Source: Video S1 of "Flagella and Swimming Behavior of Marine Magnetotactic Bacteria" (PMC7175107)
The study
A review of the flagella and swimming of marine magnetotactic bacteria, single-celled and multicellular. These bacteria carry chains of magnetic crystals (magnetosomes) that let them align with and swim along magnetic field lines. Swimming is commonly watched in a droplet of sample under an optical microscope, where oxygen diffuses in from the edge towards the centre.

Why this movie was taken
To record the motility of big rod-shaped magnetotactic bacteria near the edge of a droplet; most other single-celled forms are too small to follow easily. The related figure tracks one bacillus about 4 µm long and places the droplet edge on the magnetic north side. The movie is a single greyscale panel with no fluorescent marker and no mutant or drug treatment described. The curved boundary at the left is probably the droplet edge, but it is not labelled. The species, field strength, frame interval and scale are not stated, and no clock or scale bar is visible in the frames seen.

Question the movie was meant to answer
How do the rod-shaped bacteria move, in direction and over time, in relation to the droplet edge and the magnetic field?

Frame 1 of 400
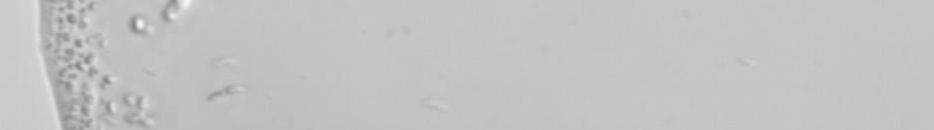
Magnetotactic bacteria couple a compass to a motor. Each cell's chain of magnetosomes acts as a dipole that the field turns passively, while rotating flagella supply the thrust, so swimming is largely confined to the field axis. In open water, work on other strains shows that this reduces the search for low oxygen to roughly one dimension, with oxygen sensing deciding which way along that axis the cell travels; within sediment the average alignment can be far weaker (PMC4102565). The droplet sets those cues against each other: a north-seeking cell is guided toward the edge, where oxygen enters, and may back away if conditions there are unfavourable. The movie can test whether the big rods stop at the edge, turn around or shuttle.

At the start, many small, rounded bodies already crowd a band just inside the probable droplet edge, most likely magnetotactic cocci that swam there earlier, though some could be non-magnetic cells or particles. A few elongated cells lie in the sparsely populated liquid behind them, the clearest a slender rod close to the crowd. Their long axes point roughly toward the edge, with modest tilts in differing directions, which fits field alignment loosened by thermal and flagellar wobble. A single frame cannot show which cells are swimming, or which way.

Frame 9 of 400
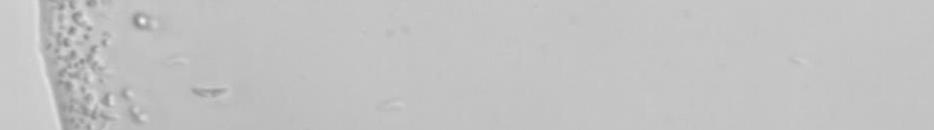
The big rods are swimming in both directions along one axis. Two faint rods travel more than a body length toward the edge while a third, far from it, moves away at similar speed. That fits the field setting the axis and the flagellar motors choosing the sense of travel. The outbound cell may be backing up after a motor reversal or may have opposite magnetic polarity; no cell turns round here, so the two cannot be separated yet.

Each faint rod tips one way and then the other as it advances, so the tilts I put down to loose alignment look more like helical swimming, probably the body counter-rotating against its flagella. The clearest rod also appears to roll, its curvature changing as it levels out, yet it advances only about half its length. Why it is slower is unclear; weaker thrust or drag from a nearby surface could explain it.

The rounded bodies jostle and swap places but stay in their band, consistent with motile cocci held against the edge.

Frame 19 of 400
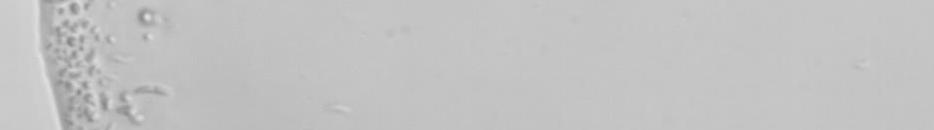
The big rods keep swimming without changing direction, which suggests that each cell's motors hold one sense of rotation while its magnetosome chain holds the heading. The three inbound rods all continue toward the edge, and the outbound cell has gone several body lengths farther away at similar speed. Its long, steady run looks less like a brief backing-up step, though opposite polarity remains possible.

The clearest rod has sped up to match the others, covering more than one and a half body lengths, so its earlier slowness was not a lasting loss of thrust. It may have just restarted or reversed. Its tilt alternates and its bend flips from one side to the other, supporting a curved body rolling as it follows a helical path.

This rod and the nearest faint one are now reaching the inner fringe of the crowd, with no turn yet. At least one rounded body moves in the liquid just beyond the band, so the cocci are probably not strictly confined to it.

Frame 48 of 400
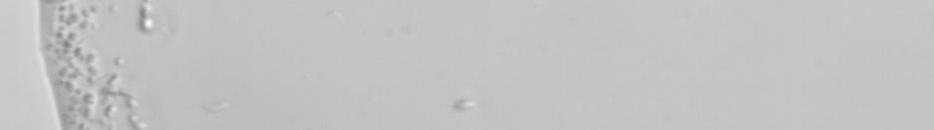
Cells now leave the edge as others arrive, so the crowd exchanges members with the liquid behind it. A compact, plump cell appears at the crowd's inner fringe and runs straight away from the edge, covering ground nearly three times as fast as the rods. Its shape and speed suggest a coccus, since magnetotactic cocci are fast swimmers in other work. It passes an inbound rod on nearly the same track, and neither visibly changes heading, as expected if the field sets the axis and each cell's motors its direction. A faint slender cell also swims outward from near the fringe, at closer to rod speed.

Departures near the edge favour motor reversal, probably oxygen-triggered, but no reversal is seen and opposite polarity remains possible.

The clearest rod pushes into the crowd and is lost among the cells. An elongated cell lies at the fringe by the end; it may be the same rod backing out, but its identity is uncertain. The far outbound rod has left the field without turning.

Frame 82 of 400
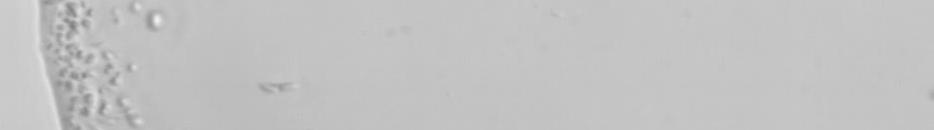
A large rod now escapes the crowd and swims several body lengths away from the edge, so entering the crowd does not trap these bacteria. It emerges from the fringe where the clearest rod was lost, which strengthens the idea that this is the same cell backing out. If so, opposite polarity cannot explain it: a motor reversal, probably prompted by high oxygen, would. The reversal itself was hidden, so identity is still a guess.

The rod leaves at a steady pace, then slows by roughly a third without turning. Its thrust may be weakening, or its path may be tilting out of the focal plane. Its outline keeps changing around a central notch; a rolling, curved body could do this, as could a dividing cell or two rods travelling together.

The faint inbound rod reaches the fringe as this one leaves. The presumed coccus holds its much higher speed until it exits the field, and the faint slender cell also keeps going outward, so departing cells sustain long runs.

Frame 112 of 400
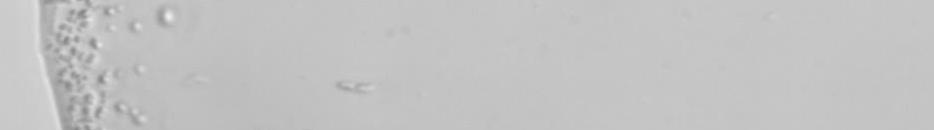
The escaping rod is losing propulsion while its magnetosome chain keeps it on course. It holds its speed at first, then slows in steps to less than half, with the same heading. It stays about as sharp and as long, so a tilt out of the focal plane, which I offered earlier, now looks unlikely. Bacteria this small cannot coast, so its flagella are probably still turning but pushing less; drag near a surface is an alternative. This could precede another reversal, but none occurs.

The slowdown is not shared. The faint slender cell far ahead keeps a steady outward pace, now nearly four times the rod's. Another faint elongated cell emerges from the fringe and swims outward, perhaps the recent inbound rod backing out.

A single compact cell cuts steeply across this traffic, passing just behind the rod, its path bending further across the common axis. It is probably weakly magnetic or non-magnetic, so not every swimmer here follows the field.

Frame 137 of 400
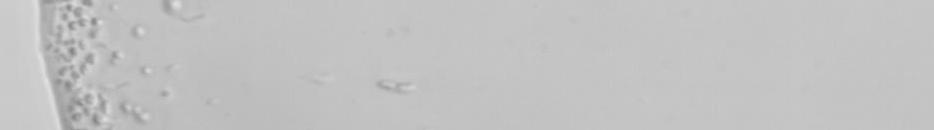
The escaping rod has settled into slow swimming, so its propulsion was turned down rather than failing progressively. It advances about one body length at an even pace, on the same heading, with no stop or reversal. The fainter rod behind it follows nearly the same line at about three times that speed and halves the gap. Because this follower crosses the stretch where the leader slowed, local oxygen alone is an unlikely cause. Fewer active flagella or drag from a nearby surface remain possible, especially as the faint rod probably swims at another depth. The leader still shows two offset parts around its notch and travels as one unit, which fits a dividing cell or attached pair, though a bent single cell is not excluded.

The crowd keeps releasing cells. A thin, wavy cell, perhaps a spirillum, wriggles outward past the stationary rounded bodies, and a compact cell leaves on a fairly straight outward path. The distant slender cell exits the field without turning.

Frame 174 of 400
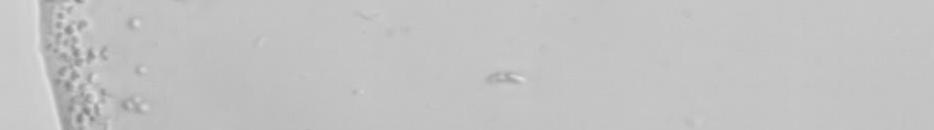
The escaping rod shows that its slow swimming was reversible. It creeps less than a body length, then surges about one and a half body lengths at roughly two and a half times that pace, and finally drops back near its slow speed, still outbound. I was wrong to say it had settled. The surge begins as the faint follower catches up and draws alongside its rear, and the two then travel at nearly matched speed. The follower may have pushed it or drawn it along through the shared fluid, but a spontaneous recovery of flagellar thrust or a release from surface drag could coincide. When the rod slows again, the follower can no longer be told apart; it may overlap the rod or have left focus. The two-part body stays together throughout.

The thin, wavy cell runs straight outward at a steady pace close to the rod's surge speed, its bends changing as it goes. A fainter cell farther out goes faster still, and a compact cell also keeps going outward. None of them reverses.

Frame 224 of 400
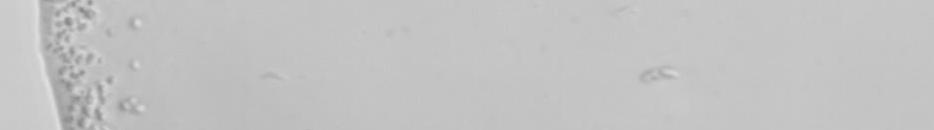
A faint, compact cell far from the edge turns back in view, the first visible change of direction along the common axis. Its fast outbound run slows over about 20 frames and almost stops, with a slight sideways wander. It then heads back along nearly the same line, regaining most of its former speed before it leaves the field. Flagellar reversal would explain this, but a rounded body cannot show whether it backed up or made a tight turn.

A faint elongated cell, probably the follower, also swims back toward the edge. It had drawn alongside the big rod on an outbound run; now a faint cell separates from the rod's rear and runs inward for several body lengths along the same axis, its tilt alternating, at a speed resembling the follower's outbound pace. Reversal explains this simply, but the overlap hid the turn for a few frames, so a different inbound cell passing the rod remains possible.

The big rod keeps going outward in bursts: it slows, surges again after the faint cell has left, then falls back to less than half the surge speed. This weakens my suggestion that the follower pushed it; fluctuating thrust or intermittent surface drag fits better. Its two-part body stays together. A small compact cell overtakes the slowed rod's rear and is lost against its flank.

The wavy cell holds a steady outbound run.

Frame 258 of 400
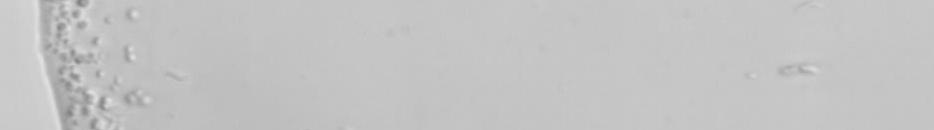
A slender cell reverses in plain view close to the crowd, the first visible switch here from inward to outward swimming. The faint inbound cell keeps its pace until about a body length from the outermost rounded bodies, makes no net progress briefly, then moves outward at roughly half its inbound speed. Its long axis stays on the common line with no U-turn, as expected if the flagellar motors switched while the magnetosome chain held the body's alignment. Rising oxygen is the likely trigger, but it is not measured. This makes a reversal hidden in the crowd more plausible for the big rod, and contact with the crowd is evidently not required.

The big rod creeps outward, then surges four to five times faster, overtaking the pace of the steadily swimming wavy cell. A small compact cell, probably the one that came up behind the rod earlier, moves along its flank to the front just before the surge. The surging rod overtakes it, yet it keeps swimming outward in the rod's wake and all but stops by the end. Contact might have released the rod from drag, but a spontaneous thrust recovery fits equally well.

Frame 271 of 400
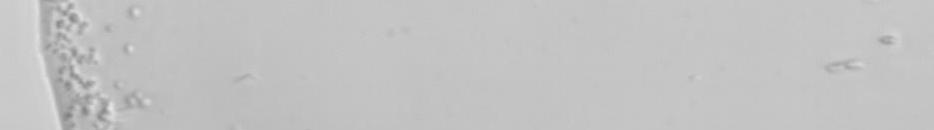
The slender cell recovers full thrust after reversing, so its motors seem to switch first and regain speed second. Its outbound pace nearly doubles after the opening steps, then holds steady while its tilt and curve keep alternating. A run several body lengths long away from the edge is more than a brief recoil, and fits a sustained retreat, probably from oxygen.

The big rod does the opposite: it covers about one body length while its speed falls gradually to roughly a third, without turning. The surge thus fades rather than switching off, as expected if flagella drop out in turn or drag builds near a surface.

The small compact cell that swam outward in the rod's wake has turned back: it heads toward the edge and gathers speed, while nearby specks stay still, ruling out bulk flow. Like the slender cell, it changes direction before it regains pace, but far from the edge and in the opposite sense. A darker compact cell enters from far out and also swims inward, faster, closing on the rod's leading end. Inbound traffic therefore continues as other cells retreat, each apparently setting its own direction along the shared axis.

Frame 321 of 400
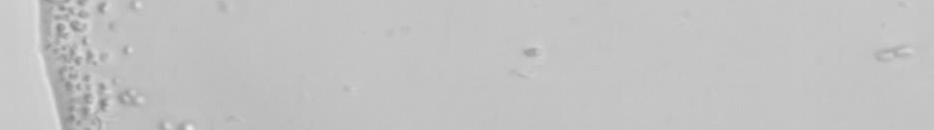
The big rod's outward thrust fades until it wavers between forward and back. It first advances just over one body length, slowing a little. In the second half of the interval it slips back toward the edge by about a quarter of its length, then regains that ground, so it ends with almost no outward gain. Its tilt and bend keep alternating, so the flagella are probably still rotating but with too little net thrust, or with thrust that cancels between the two ends if this is a dividing cell. It also creeps sideways by about a quarter of a body length. That argues against firm attachment and fits a body rolling near a surface, although weak drift is possible. It makes no sustained reversal.

The slender cell holds its recovered speed for over ten body lengths, confirming a sustained retreat. It passes the small inbound compact cell, then draws level with the darker one at close range, and none of the three changes heading. Those two now swim at nearly equal, steady speed, so the difference I noted was not lasting.

Another faint slender cell leaves the fringe, so departures continue.

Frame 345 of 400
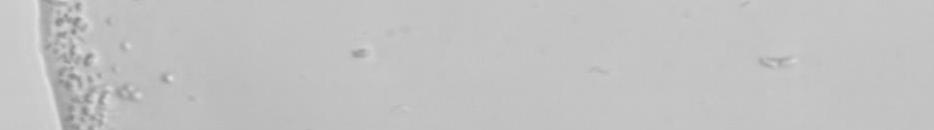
The big rod reverses in plain view and heads back toward the edge, so its long retreat was one leg of a shuttle. Its near-stall now looks like the prelude to a switch in flagellar thrust. It accelerates over the first steps, then covers about three body lengths in total at an even pace, with its long axis still on the common line and no U-turn. This smooth run contrasts with its outbound bursts and weakens surface drag as their cause; flagellar thrust may simply be less stable when backing up. The two-part body stays together.

The slender cell reverses a second time. Its outward run slows, nearly stops, then turns inward without the body swinging round. A cell that can switch both ways cannot owe its direction to fixed polarity alone. The rod turned much farther from the edge, so a single shared oxygen threshold is unlikely; adaptation or an internal timer could end each retreat.

The compact cells keep swimming steadily inward, and the newly departed slender cell steadily outward, so the switches are individual.

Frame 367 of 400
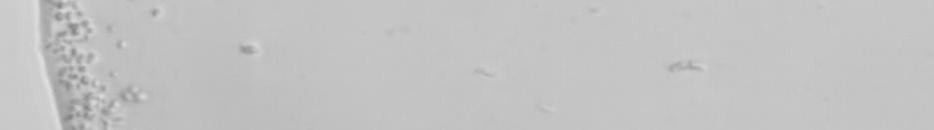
The darker compact cell cuts its net thrust well short of the crowd, so contact cannot be what stops it. It swims inward at a steady pace, roughly twice the big rod's, slows over a few steps, then barely advances while creeping slightly sideways. This resembles the near-stall before the rod reversed, so its flagellar motors may be about to switch, perhaps in response to oxygen, but no reversal is seen yet. The slender cell first turned much nearer the crowd, which again suggests that each cell sets its own turning point.

The big rod keeps returning for more than two body lengths at a nearly even pace, its two parts together, confirming a sustained inward leg. The slender cell quickly regains speed after its second switch and holds it, again switching direction before restoring full thrust. It passes the outbound slender cell on a nearby track, and neither changes heading, so passing close does not trigger reversal. Meanwhile another compact cell leaves the fringe.

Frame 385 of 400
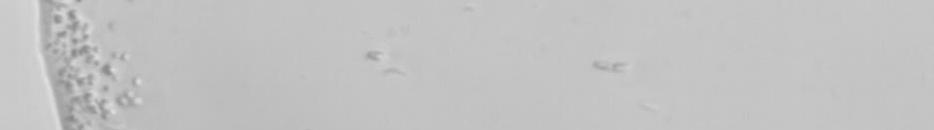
The darker compact cell reverses well short of the crowd, so its near-stall was the prelude to a motor switch. It creeps outward, then accelerates roughly fourfold and holds a steady pace about two and a half times the big rod's, on the common axis with no U-turn. Like the slender cell, it switches direction before regaining full thrust; high oxygen is the probable trigger. By the end it is alongside an inbound slender cell, and neither turns.

The outbound slender cell slows, then makes no further progress, with at most a slight step back. Its retreat may be ending in a reversal too, though this is not yet established.

The compact cell that left the fringe appears instead to curve round and return to it. A U-turn of this kind suggests a weakly magnetic or non-magnetic swimmer, although contact with a surface could also bend its path.

The big rod keeps returning, for another two body lengths, its two parts together.

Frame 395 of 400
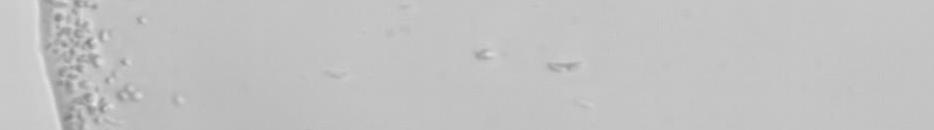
The outbound slender cell ends its retreat by reversing, so its stall was another prelude to a switch in flagellar thrust. It creeps inward at first, then moves more than twice as fast and holds roughly that pace toward the edge, along the common axis with no U-turn. Nearby specks stay put, so bulk flow does not carry it. It is the fifth cell seen to turn back inward, after two compact cells, the big rod and the first slender cell, and it does so well short of the rod's turning point. Turning back is therefore shared, with each cell's retreat probably ended by its own adaptation or timing.

The big rod returns a further body length or more, slightly faster toward the end, its two parts together. The darker compact cell sustains its outbound run at about two and a half times the rod's average pace, closing on it head-on. The first slender cell and another faint slender cell swim steadily inward, while one more compact cell leaves the fringe quickly.

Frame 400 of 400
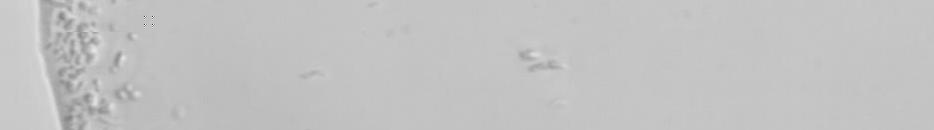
The big rod ends the movie still on its inward leg, so the recording closes on a shuttle rather than a final stop at the edge. It covers about half a body length at an even pace, its two parts together, while its tilt alternates. The darker compact cell swims outward at about 2.4 times that pace and draws alongside its leading end; neither changes heading, again fitting field-held axes with individually set motors. The three faint slender cells all keep swimming inward at similar, steady speeds. The apparent halt in the last frame is mostly a repeated image, not a stall.

At the crowd's fringe, a stretched outline lies parallel to the edge, across the common axis. It may be a compact cell racing past a stationary neighbour and overlapping it, but only one new frame shows it, so its motion is not established.

Overall, the magnetic field probably constrains the line of travel, while reversible flagellar thrust sets direction along it. Oxygen remains the likely but unmeasured trigger.

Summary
Magnetotactic bacteria join a passive compass, the magnetosome chain, to flagellar motors. The field probably sets the line of travel, while each cell's thrust sets its direction along that line. At frame 1, rounded cells, probably cocci, crowd the probable droplet edge. Rods swim both toward and away from it by frame 9. One big rod pushes into the crowd at about frame 30 and is hidden by about frame 36; a big rod, probably the same cell, emerges at the same place at frames 46–49. It retreats with slowdowns and surges, wavers back and forth (frames 298–321), then reverses and heads back by frame 345, still inbound at frame 400. Two compact cells turn inward far from the edge, near frames 194 and 257. A slender cell reverses outward near the crowd by frame 258 and inward by frame 345. A darker compact cell reverses outward by frame 385, and another slender cell reverses inward by frame 395. The elongated cells stay on the common axis, without U-turns; rounded bodies cannot show this as clearly. Rising oxygen probably prompts retreat from the edge, but it was not measured. Times are frame numbers because the frame interval is unknown.

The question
The movie answers this partly. It clearly shows elongated cells moving both ways along an axis roughly perpendicular to the probable edge. The big rod retreats for many body lengths and returns (frames 49–400), with its turn visible between frames 321 and 345. A slender cell reverses both ways (frames 258 and 345), so fixed polarity alone cannot explain its direction. The big rod's inward-to-outward turn was hidden in the crowd, so its full shuttle rests on a probable identity. The field's role is inferred: its direction is neither shown nor changed, and a few rounded cells swim steeply across the common axis (for example frames 100–108). Oxygen, absolute speed and true timing are also unavailable.

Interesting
First, turning points differ between cells. Five cells turned back inward, at distances from about 12 to 19 big-rod lengths beyond the crowd, the big rod farthest. The slender cell turned outward less than one big-rod length from the outermost bodies, and the darker compact cell well short of the crowd. Adaptation, internal timing or random switching may matter more than one shared oxygen threshold; in hanging drops, axial magnetotactic bacteria are reported to reverse at random where no clear gradient exists (PMC4102565). I am fairly sure of the difference, not its cause. Tracking many cells under mapped, then uniform, oxygen would test this.

Second, the big rod's retreat was bursty but its return smooth. Its flagella may push less stably when backing up, or surface drag may have differed. This is one cell, so confidence is low to moderate. Fluorescently labelled flagella, filmed at high speed and known depth, could separate these.

Third, the big rod keeps two offset parts around a notch throughout. It may be a dividing cell or attached pair, with two motor sets cooperating or opposing each other; a bent single cell remains possible. Confidence is low. Membrane and DNA staining, then following cells through separation, would test it.

